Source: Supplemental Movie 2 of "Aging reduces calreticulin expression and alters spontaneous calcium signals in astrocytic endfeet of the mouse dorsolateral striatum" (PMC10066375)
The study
The authors image acute striatal brain slices from young, middle-aged and aging C57BL/6J mice, and test whether calcium signals in astrocytic endfeet, the astrocyte parts that ensheathe blood vessels, differ with age and which calcium sources feed them.

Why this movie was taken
It is the middle-aged (12–15 months) example. Astrocytes express the membrane-targeted calcium sensor Lck-GCaMP6f (apparently the grey channel; brighter when calcium rises). Blood vessels are labelled with tomato lectin (red). Single panel, live confocal imaging, 40x objective, recorded at 1 frame per second. The printed clock runs from 0 to 201 s. The printed label reads "Spontaneous" at the start (normal bath solution) and "Zero Ca2+" at the end (bath solution with calcium chloride omitted, to deplete extracellular calcium); whether the two parts are one continuous recording is not stated. Scale bar 15 µm.

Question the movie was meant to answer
What calcium activity occurs next to the blood vessels, and does it differ between the two bath conditions in frequency, brightness, duration or spread?

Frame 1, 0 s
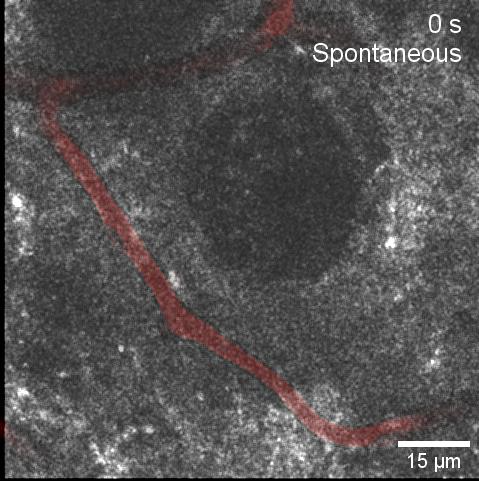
Astrocytes of the middle-aged striatum fill this slice with fine processes and extend endfeet onto a capillary, whose lectin-labelled wall is about 3.5–4 µm across and branches near the top of the field. Endfeet normally form a nearly continuous sleeve around brain vessels, where they handle water, potassium and metabolite exchange and can influence vessel tone. From other work, their calcium rises through entry across the plasma membrane and release from internal stores: the endoplasmic reticulum via IP3 receptors, and in fine processes also mitochondria (PMC8533159). Lck-GCaMP6f sits at the membrane, so it reports calcium in thin processes and endfeet that cytosolic sensors tend to miss. Omitting bath calcium will test how much of the endfoot activity depends on entry from outside.

At the start, in normal calcium, most of the astrocyte territory is dim and grainy, with brighter spots scattered through the neuropil. Beside the capillary, a small patch just above its thickened segment and a diffuse one around its lower bend are candidate endfoot domains; most of the wall has no distinct bright sleeve. One frame cannot separate a calcium event from denser membrane or higher sensor expression. The large sensor-poor area, over 30 µm wide, is too big for a typical striatal neuron soma and is probably a bundle of myelinated axons.

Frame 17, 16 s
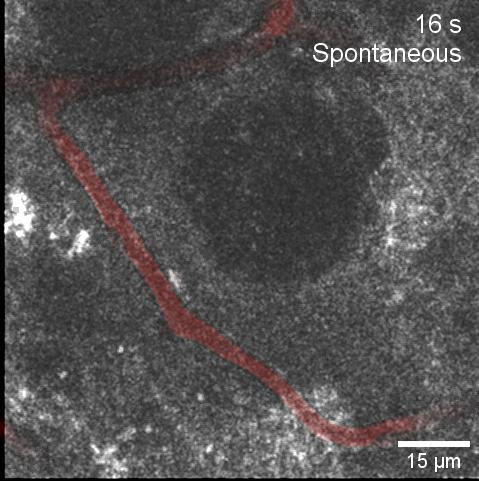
The astrocytes produce local calcium transients in normal calcium, and the strongest are in the parenchyma rather than on the capillary. The domain to the left of the vessel, already bright at the start, brightens sharply between about 9 and 14 s and spreads over roughly 6 by 9 µm. From 15 s a second patch lights up between it and the capillary, still several micrometres short of the wall at 16 s. Calcium may have spread through processes of one astrocyte, or two microdomains may have fired separately; no clear travelling front links them.

At the vessel, two small sites fire. A patch about 4 µm wide flares against the upper wall at 8 s, shrinks to a spot by 11 s and fades, with a faint return at 14–15 s. Beyond the lower bend, the capillary wall lights up over a few micrometres at about 12–13 s and is dim again by 15 s, a brief candidate endfoot event. Such local signals fit calcium entry or limited store release, which this recording cannot yet separate. The patch above the thickened segment stays nearly constant, so it probably reflects dense sensor or sustained calcium rather than a transient.

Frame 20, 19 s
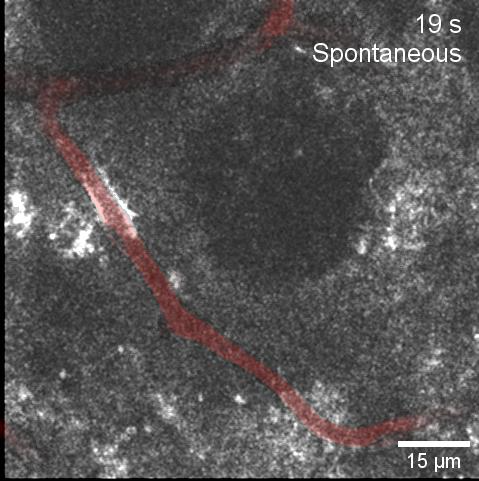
An endfoot on the straight upper stretch of the capillary now fires, the strongest vessel-associated calcium event so far. The wall is quiet at 17 s, lit at 18 s over about 5 µm, brightest on the side facing the parenchymal patch, and bright over about 17 µm at 19 s. Lck-GCaMP6f signal lines both sides and overlaps the lectin between them, as expected if endfoot membrane wraps the tube. Both edges rise within about a second, so either one endfoot or closely coupled neighbours are active.

Just before this, the parenchymal patch beside this stretch grows to roughly 10 µm across, and by 17 s its faint edge reaches within about 1–2 µm of the still-quiet wall. At 18 s small bright processes join it to the exact stretch of wall that lights first. Calcium or IP3 therefore probably passed along an astrocyte process into the endfoot, as other work describes (PMC4354411), although a single optical plane cannot exclude a shared trigger. The abrupt, extended rise suggests amplification by store release, probably alongside calcium entry, but does not prove it. The lectin outline is one still layer throughout, so it cannot report whether the capillary changes calibre.

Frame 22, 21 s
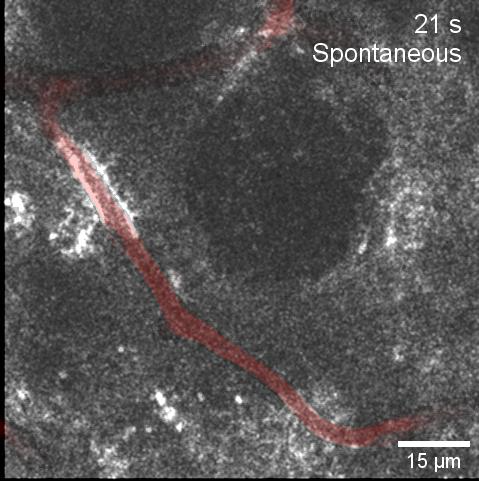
The endfoot calcium signal is now spreading lengthwise along the capillary, in one direction. The edge toward the upper bend advances about 5 µm in each second, lengthening the active sheath from roughly 17 to 27 µm, while its lower end stays put. Both sides of the wall stay bright as it extends, so calcium is being renewed along the way rather than diluted by diffusion. That favours regenerative release from endoplasmic reticulum, perhaps with calcium entry. The fixed lower end may be the border of this endfoot or a less excitable stretch.

The neighbouring parenchymal domain stays bright and joined to the wall by small processes, so the site of first contact remains active while the wave moves away from it.

A separate endfoot fires at the top branch: at 21 s Lck-GCaMP6f rises abruptly over and beside the lectin-labelled wall there, together with a thin process about 14 µm long that runs from it into the neuropil. The wall between it and the first endfoot remains dim, so this is probably an independent astrocyte event.

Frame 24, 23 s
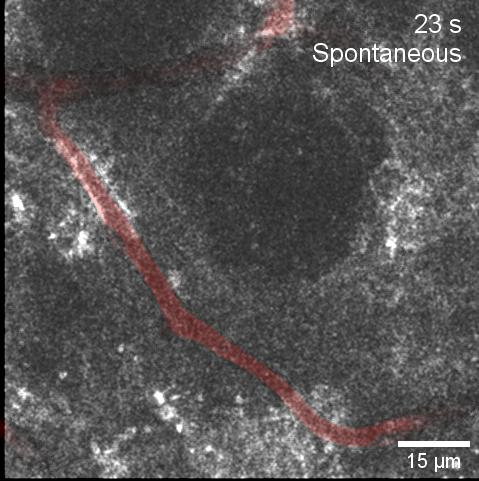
The endfoot has stopped spreading its calcium signal and is now clearing it. At 22 s the active sheath still ends just below the upper bend, while short spurs reach about 3–4 µm into the neuropil on its far side, probably fine processes joined to the endfoot. By 23 s Lck-GCaMP6f dims along both edges, leaving broken bright stretches rather than a front retreating from one end. Removal therefore seems to act along the whole endfoot, presumably by pumping into the endoplasmic reticulum and out across the membrane once release or entry slackens. The event peaks and largely fades within about 5 s of onset.

The parenchymal domain beside it shrinks over the same second and weakens its bridge to the wall. This parallel decline fits a shared astrocyte without proving it. The top-branch endfoot instead peaks at about 23 s, on its own schedule. The astrocyte domain beyond the probable axon bundle also stays bright, so general dimming or focus drift is unlikely.

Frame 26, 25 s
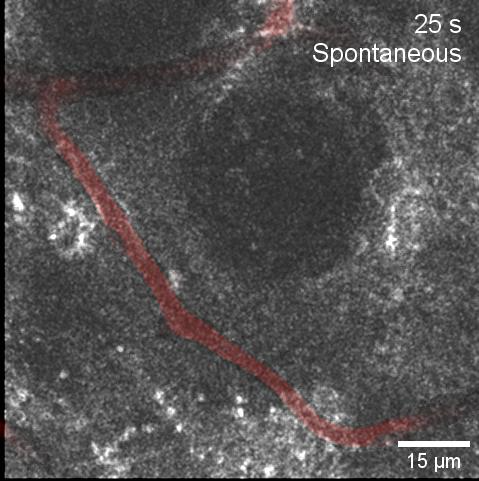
The endfoot has almost finished clearing its calcium, while the parenchymal domain beside it stays active and partly recovers. Lck-GCaMP6f along the capillary fades through 24 s, and by 25 s only faint rims remain, mainly along the lower part of the segment that fired, so the event lasts about 7 s from onset to near baseline. The side spurs fade with it, as expected if they share the endfoot's calcium. Pumping and exchange now presumably outpace any remaining release or entry.

The neighbouring domain instead regains some brightness as a ragged ring about 10 µm across with a dim centre, probably processes around a sensor-poor structure such as a small cell body or neurite bundle. Even if it belongs to the same cell as the endfoot, calcium is therefore cleared locally. Its continued activity does not re-ignite the endfoot, which may be refractory or only conditionally coupled to it. The top-branch endfoot fades more slowly and is still raised.

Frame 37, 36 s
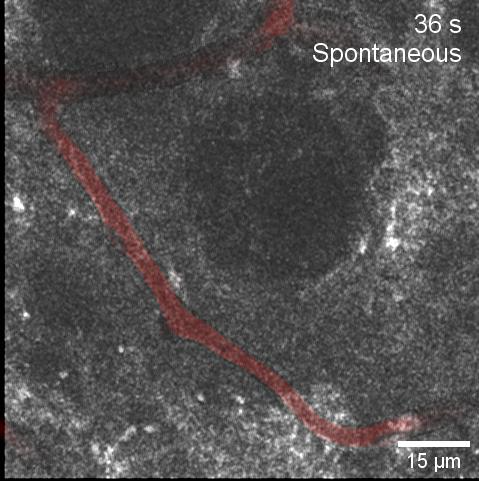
The endfoot site beyond the capillary's lower bend switches on again while the upper endfoot stays quiet. Lck-GCaMP6f over the lectin-labelled wall there is not clearly raised at 27 s, jumps within a second at 28 s and is still raised at 36 s, confined to about 7 µm. Unlike the earlier spreading event, this one stays local and far outlasts it, and unlike the same site's flash at 12–13 s it persists. Sustained calcium entry, or store release too weak to recruit neighbouring membrane, could explain that; the zero-calcium bath may help separate them. The wall between the two sites shows no travelling signal, so they probably fired independently.

The ring-shaped parenchymal domain beside the upper endfoot clears gradually, breaking up by 29 s and leaving a small spot by 36 s, and the top-branch endfoot is near baseline by about 29 s. Across the probable axon bundle, astrocyte processes stay active, and a spot at the bundle's border rises again from about 30–32 s. Calcium thus rises and clears separately in each territory.

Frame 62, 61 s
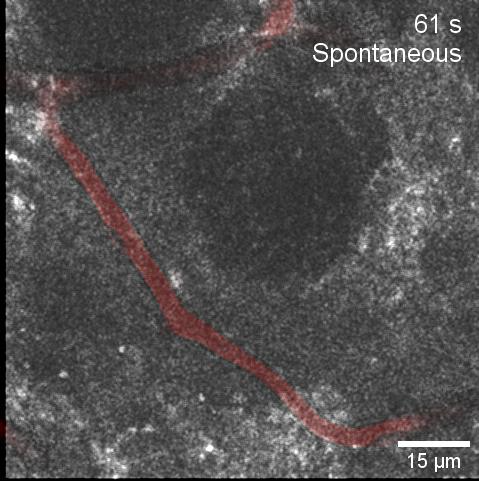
The endfoot calcium activity moves to new sites: the capillary's top branch fires abruptly at 55 s, its second event, and is already fading at 61 s, as the upper bend lights up from 60 s. At the bend, Lck-GCaMP6f covers about 14 µm of wall plus adjoining neuropil that was dim at 57 s. This is just beyond where the earlier endfoot wave stopped, so that limit was probably a border between endfeet or excitable domains. The sequence could mean spread along the vessel, but no signal visibly crosses the poorly focused stretch between them, so independent firing is equally plausible. The endfoot beyond the lower bend widens to about 12 µm at 38–41 s as the next stretch joins, then returns toward baseline from about 48 s, after roughly 20 s of activity.

Before this, the parenchymal domain beside the upper endfoot reactivates, peaks near 44 s with processes reaching almost to the wall, and clears by 57 s. The endfoot stays quiet throughout. Some 20 s after its own event, lingering refractoriness is less likely, which favours weak or conditional coupling. The domain farther out, about 15 µm from the wall, also fires a second time, at about 43–54 s, again without an endfoot response.

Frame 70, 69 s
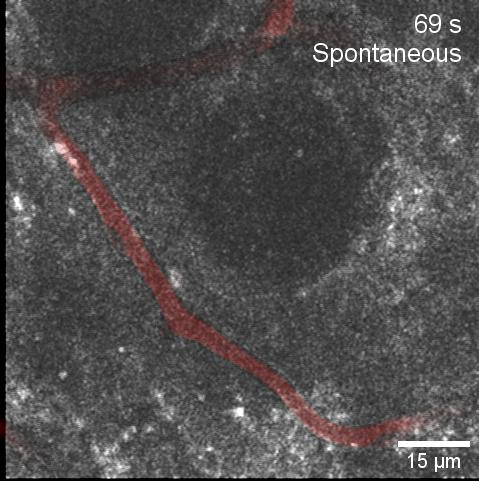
The endfoot at the upper bend completes its calcium transient, and a neighbouring stretch of wall then fires abruptly. Lck-GCaMP6f at the bend and in the adjoining neuropil peaks around 62 s, fades from 64 s and is near baseline by 68 s. Their joint decline suggests one astrocyte territory clearing calcium, presumably into its stores and out across the membrane.

A faint glow then appears beside the wall just below the bend, and within a second calcium rises sharply along about 8 µm of wall there. The fast onset fits amplified store release, though rapid entry is also possible. The site lies near the upper limit of the 19–22 s wave, so this could be the first endfoot re-firing at its upper end or a separate domain at the border.

Farther down this stretch, a small spot brightens at 62–65 s, grows to no more than about 5 µm and vanishes, so a local rise need not recruit the whole endfoot. The endfoot beyond the lower bend also fires again from 66 s, over about 8 µm, with no signal along the long stretch of wall between.

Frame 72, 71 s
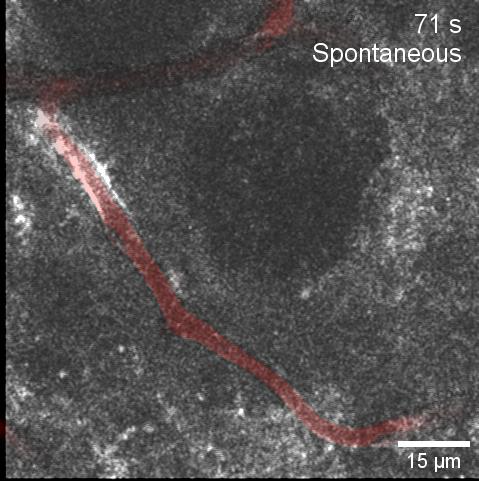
The endfoot sheath turns the local rise below the upper bend into a wave spreading both ways along the capillary. Lck-GCaMP6f covers about 8 µm of wall at 69 s, 14 µm at 70 s and roughly 27 µm at 71 s. Its lower front advances about 6 µm per second, similar to the first wave but in the opposite direction, so this membrane can carry calcium signals either way. The opposite side of the vessel joins by 70 s, and the signal brightens as it lengthens, which favours regenerative store release, perhaps with calcium entry, over passive diffusion.

The upper bend glows faintly at 70 s and is bright at 71 s, only about 9 s after its previous peak, so it has recovered quickly. Activity now spans the limit where the first wave stopped, so that border is at most a conditional one; near-simultaneous firing of two endfeet remains possible. The neighbouring parenchyma shows no matching surge; only a small process about 6 µm from the wall flickers at 70 s, ahead of the front's arrival at its level.

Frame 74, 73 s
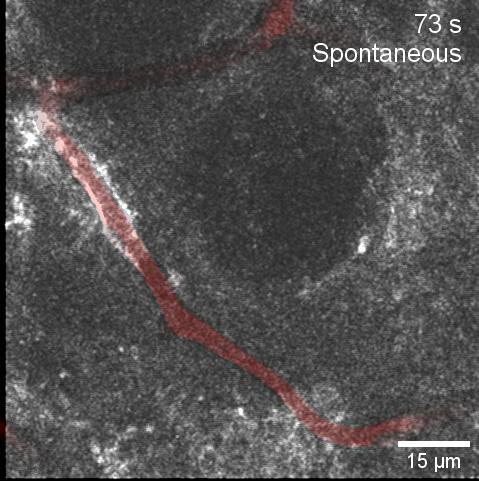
The endfoot calcium wave keeps travelling down the capillary while the stretch that fired first starts to clear. Its lower front advances another 9 µm or so by 72 s and then slows to about 2 µm in the next second, extending the active sheath from roughly 27 µm at 71 s to just over 40 µm at 73 s, about 5 µm past the fixed lower end of the first wave. That end was therefore probably a temporary limit rather than a cell border. Lck-GCaMP6f fades near the starting site as the front stays bright, as expected if each patch of endoplasmic reticulum triggers the next and then stops releasing. Calcium entry could still contribute.

Neuropil beside the upper bend brightens strongly at 72–73 s, about a second after the wall there, which suggests spread outward from the endfoot, though separate activation is possible. Farther down, the small process about 6 µm from the wall brightens as the front passes, but it had flickered before the front arrived, so its direction of coupling is unclear.

Beyond the capillary, a compact spot at the axon bundle's border switches on at 72 s, probably independently.

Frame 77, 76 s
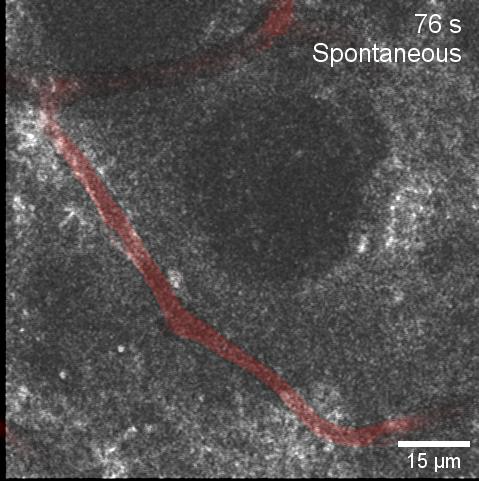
The endfoot wave has stopped travelling down the capillary, and the sheath clears its calcium unevenly. After 73 s the lower front advances no more than about 1–2 µm, ending several micrometres short of the patch above the thickened segment. Lck-GCaMP6f fades first along the middle of the active wall; the lower end stays bright to 75 s and is nearly dim by 76 s, while the stretch where the wave began, next to the upper bend, remains raised. Clearing therefore does not simply follow the order of firing: the travelling part carries a brief pulse of about 4 s at each point, whereas the starting end seems to receive longer release or entry. The stop could mark an endfoot border or release too weak to recruit the next stretch.

Neuropil at the upper bend dims slowly along with that starting end. About 6–7 µm from the wall, the small branched process peaks near 75 s and stands out at 76 s as the endfoot clears. It outlasts the wall, but because it had begun by 70–72 s it is not clearly a delayed outward response.

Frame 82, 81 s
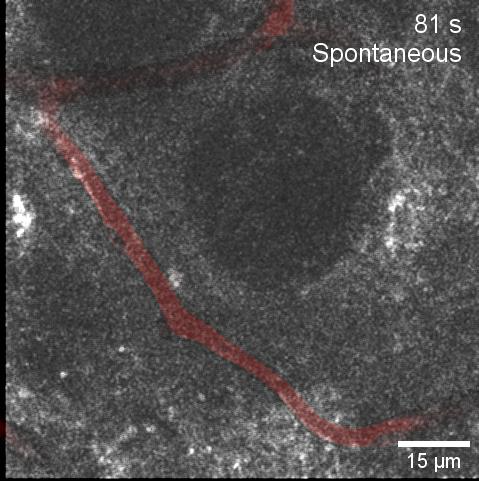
The astrocyte sheath finishes clearing its calcium wave along the middle and lower wall, while a parenchymal domain about 15 µm from the wall fires strongly. Lck-GCaMP6f along that part of the endfoot is near baseline by 78–79 s, but the wall just below and at the upper bend, with its neuropil, fades only partly. The small branched process and the spot at the axon bundle's border also fade, each at its own pace.

The parenchymal domain starts to rise at about 80 s and grows to roughly 4 by 8 µm by 81 s, brightening as it enlarges. This suggests amplified store release, with entry possible. It is the domain that fired at about 10–20 s, before the first endfoot wave, and again at 43–54 s, when no wave followed, so its surges do not reliably predict an endfoot event.

At 81 s a spot about 2 µm wide brightens on the wall below the bend, within about 5 µm of where the last wave began. It may be a new initiation, but no signal links it to the domain, and the similar spot at 62–65 s died out locally.

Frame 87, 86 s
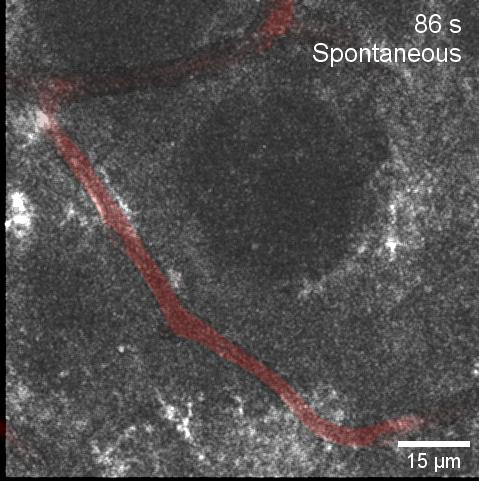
The endfoot starts a third wave from the spot below the upper bend, so that spot was a true initiation. Lck-GCaMP6f spreads down the wall at about 3 µm per second on average, roughly half the earlier speed, and as a short pulse. The starting site has dimmed by 85–86 s while the front brightens both sides of the capillary about 15 µm farther down. The same membrane fired only about 10 s before, so partly refilled endoplasmic reticulum or receptors still recovering may be slowing the relay.

A small process about 6 µm from the wall, the one active around the second wave, brightens again from about 84 s, in the same second as the wall at its level. The repeat supports local coupling between process and endfoot, but not its direction. The parenchymal domain fired first and stays bright; since it was quiet in the 10 s before the second wave, it is probably not a required trigger.

The upper bend also brightens gradually, and a branched process in the neuropil beyond the lower capillary lights up over about 10 µm, probably independently.

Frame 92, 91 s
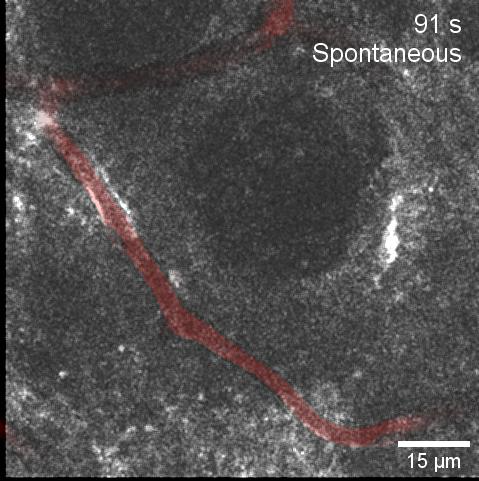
The endfoot's third wave stalls without clearing, and the same stretch of wall then rises again in place. Lck-GCaMP6f along the middle of the upper capillary dips at 87–88 s but stays well above baseline, and its front does not advance beyond the 86 s position. By 90–91 s both edges brighten over about 15 µm. Because the stretch rises together with no visible front from the upper bend, it was probably re-excited locally by renewed store release or calcium entry; incompletely refilled stores might explain why it does not spread.

The upper bend stays raised throughout, a plateau unlike its transient at 60–67 s and suggestive of sustained entry or repeated release. The small process about 6 µm from the wall is also bright and may be feeding, or fed by, this stretch. The parenchymal domain farther from the wall meanwhile clears, so its surge is not driving this re-firing.

Across the axon bundle, an astrocyte process surges at 89 s from a spot into a continuous strand about 14 µm long as its surroundings dim, again showing independent territories.

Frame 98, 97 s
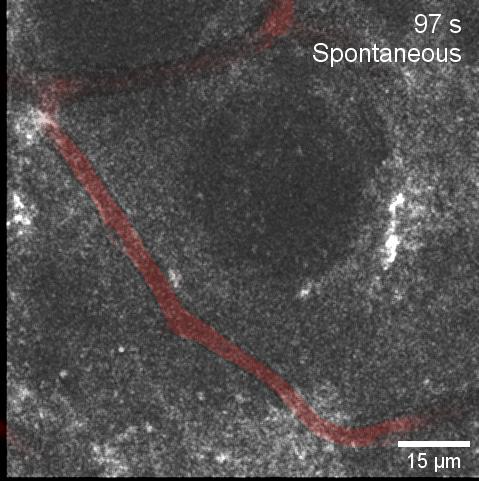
The endfoot clears its re-firing where it began, without launching another wave. Lck-GCaMP6f along the middle of the upper capillary stays bright through 92–93 s, dims from the upper part of the active stretch downward, and is near baseline by 97 s. At roughly 6–7 s it lasts about as long as the travelling events, so it probably failed at recruiting the neighbouring stretch rather than at clearing calcium. Fine processes a few micrometres from the wall brighten and fade with it, further support for local coupling between endfoot and neuropil.

The upper bend keeps its raised calcium, so it clears separately from the wall below.

The parenchymal domain about 15 µm away rises again from about 93 s, as the endfoot is declining, and stays bright without re-igniting it. This further weakens any role as an obligatory trigger.

At the axon bundle's border, a small process lights up from 95 s, while the astrocyte strand beyond stays active but thins into two bright parts.

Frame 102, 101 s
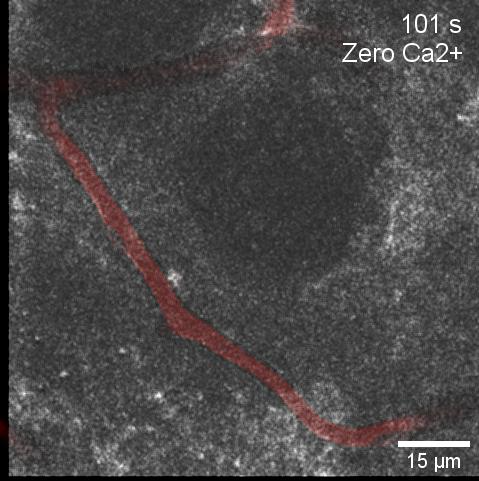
The astrocytes are now seen in zero-calcium bath, and the switch is almost certainly a cut to a later recording rather than a one-second response. Through 100 s, calcium stays high at the upper bend, in the parenchymal domain about 15 µm from the wall and in the strand across the axon bundle, while the small process at the bundle's border has cleared by 98 s. At 101 s all three active sites are dim at once, although earlier they cleared over several seconds and independently, and the tissue's position and its resting sensor signal step by about half a micrometre and 6% in the same second. That loss therefore cannot be read as a clearance rate, nor yet as proof that they needed entry.

The patch above the thickened segment persists, supporting dense sensor there over active entry. Grainy Lck-GCaMP6f in the neuropil is only slightly dimmer, so sensor and focus look comparable. Calcium activity may not be abolished: the wall at the top branch carries bright signal, and a spot appears in the neuropil far beyond the bundle. If these prove transient, internal stores or residual calcium could supply them.

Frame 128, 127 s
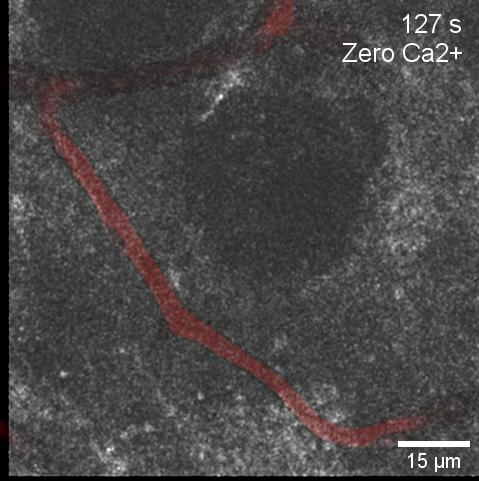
In zero-calcium bath the endfoot sheath still fires: the same stretch of the upper capillary lights up twice, each time after a process that meets it. First, a small process about 4–5 µm from the wall brightens at 107–109 s while the wall stays quiet; at 110–111 s Lck-GCaMP6f then rises along about 11 µm of wall at its foot, and by 113 s the wall is nearly dim. Second, a forked process on the opposite side appears at 118 s; at 119 s it is bright, joined to the wall, and the wall lights at the junction. By 120–121 s both sides glow over about 16 µm, extending a few micrometres toward the upper bend, and by 122 s they are dim.

The order and contact suggest that calcium or IP3 passes along astrocyte processes into the endfoot. With little calcium outside, internal stores are the likeliest source, though residual calcium is possible. Both events are shorter and dimmer than the waves in normal calcium, perhaps because stores refill poorly without entry, which glia normally use for this (PMC5585307); chance or the separate recording could also explain it.

The top-branch signal present at 101 s fades by 105 s, so it was a real event. The parenchymal domain about 15 µm from the wall flares at 108–112 s. Processes at the axon bundle's border brighten near 120 s, and another, about 12 µm long, lights up by 126–127 s near the top branch.

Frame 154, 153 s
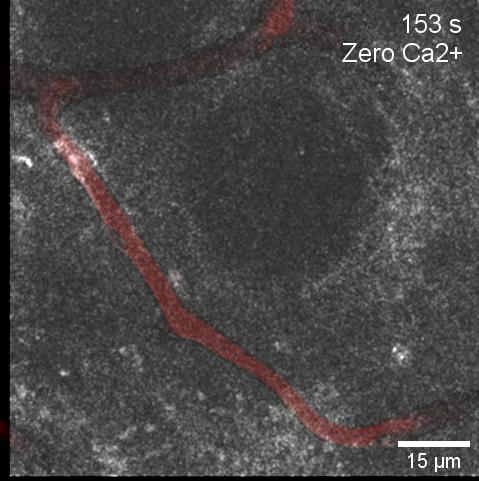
The endfoot just below the capillary's upper bend fires strongly in zero-calcium bath. The wall is quiet at 149 s, lights over about 6 µm at 150 s, smoulders there for two seconds, and by 153 s Lck-GCaMP6f covers about 14 µm of it, plus a small bright process on the vessel's far side. This is where the second wave began and within about 5 µm of the third wave's start, which suggests a persistent initiation site. Unlike at 110 and 119 s, no process visibly joins the wall first. Release from internal stores is the likeliest source, though residual calcium remains possible; the slow ignition fits a local rise that must reach a threshold before it recruits its neighbours. A short process farther out in the neuropil lights at 152–153 s, after the wall and with no continuous link.

Earlier, the top-branch endfoot lights up at 130–131 s, about 4 s after the nearby long process, and clears by 136 s. Calcium may have passed along that process to the vessel. Parenchymal patches remain local: one beside the upper capillary appears at about 142–145 s and is gone by 149 s, while a spot beyond the axon bundle builds from 149 s.

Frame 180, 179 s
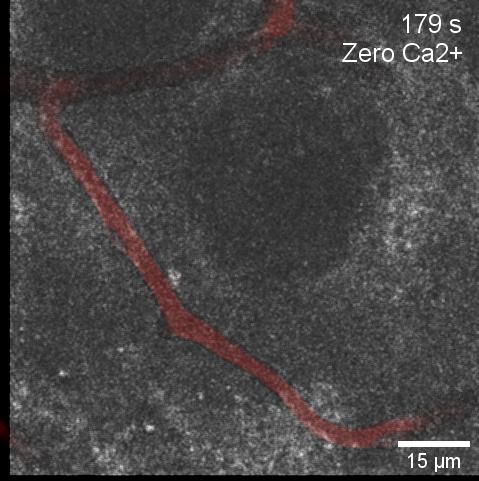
The endfoot turns the rise below the upper bend into a travelling wave in zero-calcium bath, the clearest here so far. Between 153 and 157 s the Lck-GCaMP6f front moves about 13 µm down the wall, at 4–5 µm per second at first and then slowing, lighting both sides as the starting site dims; the wall is quiet by 160 s. Its speed lies between the second and third waves in normal calcium. Regenerative release from stores is therefore probably enough to carry the relay without much entry, although omitting calcium chloride may leave traces. Entry may still matter for refilling stores.

The upper bend and adjoining neuropil flare together from 163 s and are near baseline by about 171 s, without launching a visible wave and without the long plateau seen there in normal calcium.

As the bend fades, a separate stretch lower on the upper capillary fires: at 171–172 s about 8–9 µm of wall brightens, mainly on the side away from the axon bundle, then fades by 175 s without spreading. It lies where the second wave in normal calcium ended, so that stretch can also fire alone.

A process at the axon bundle's upper border lights at about 166 s, while the spot beyond the bundle re-fires at 160–166 s and is gone by 170 s. By 179 s these sites are quiet.

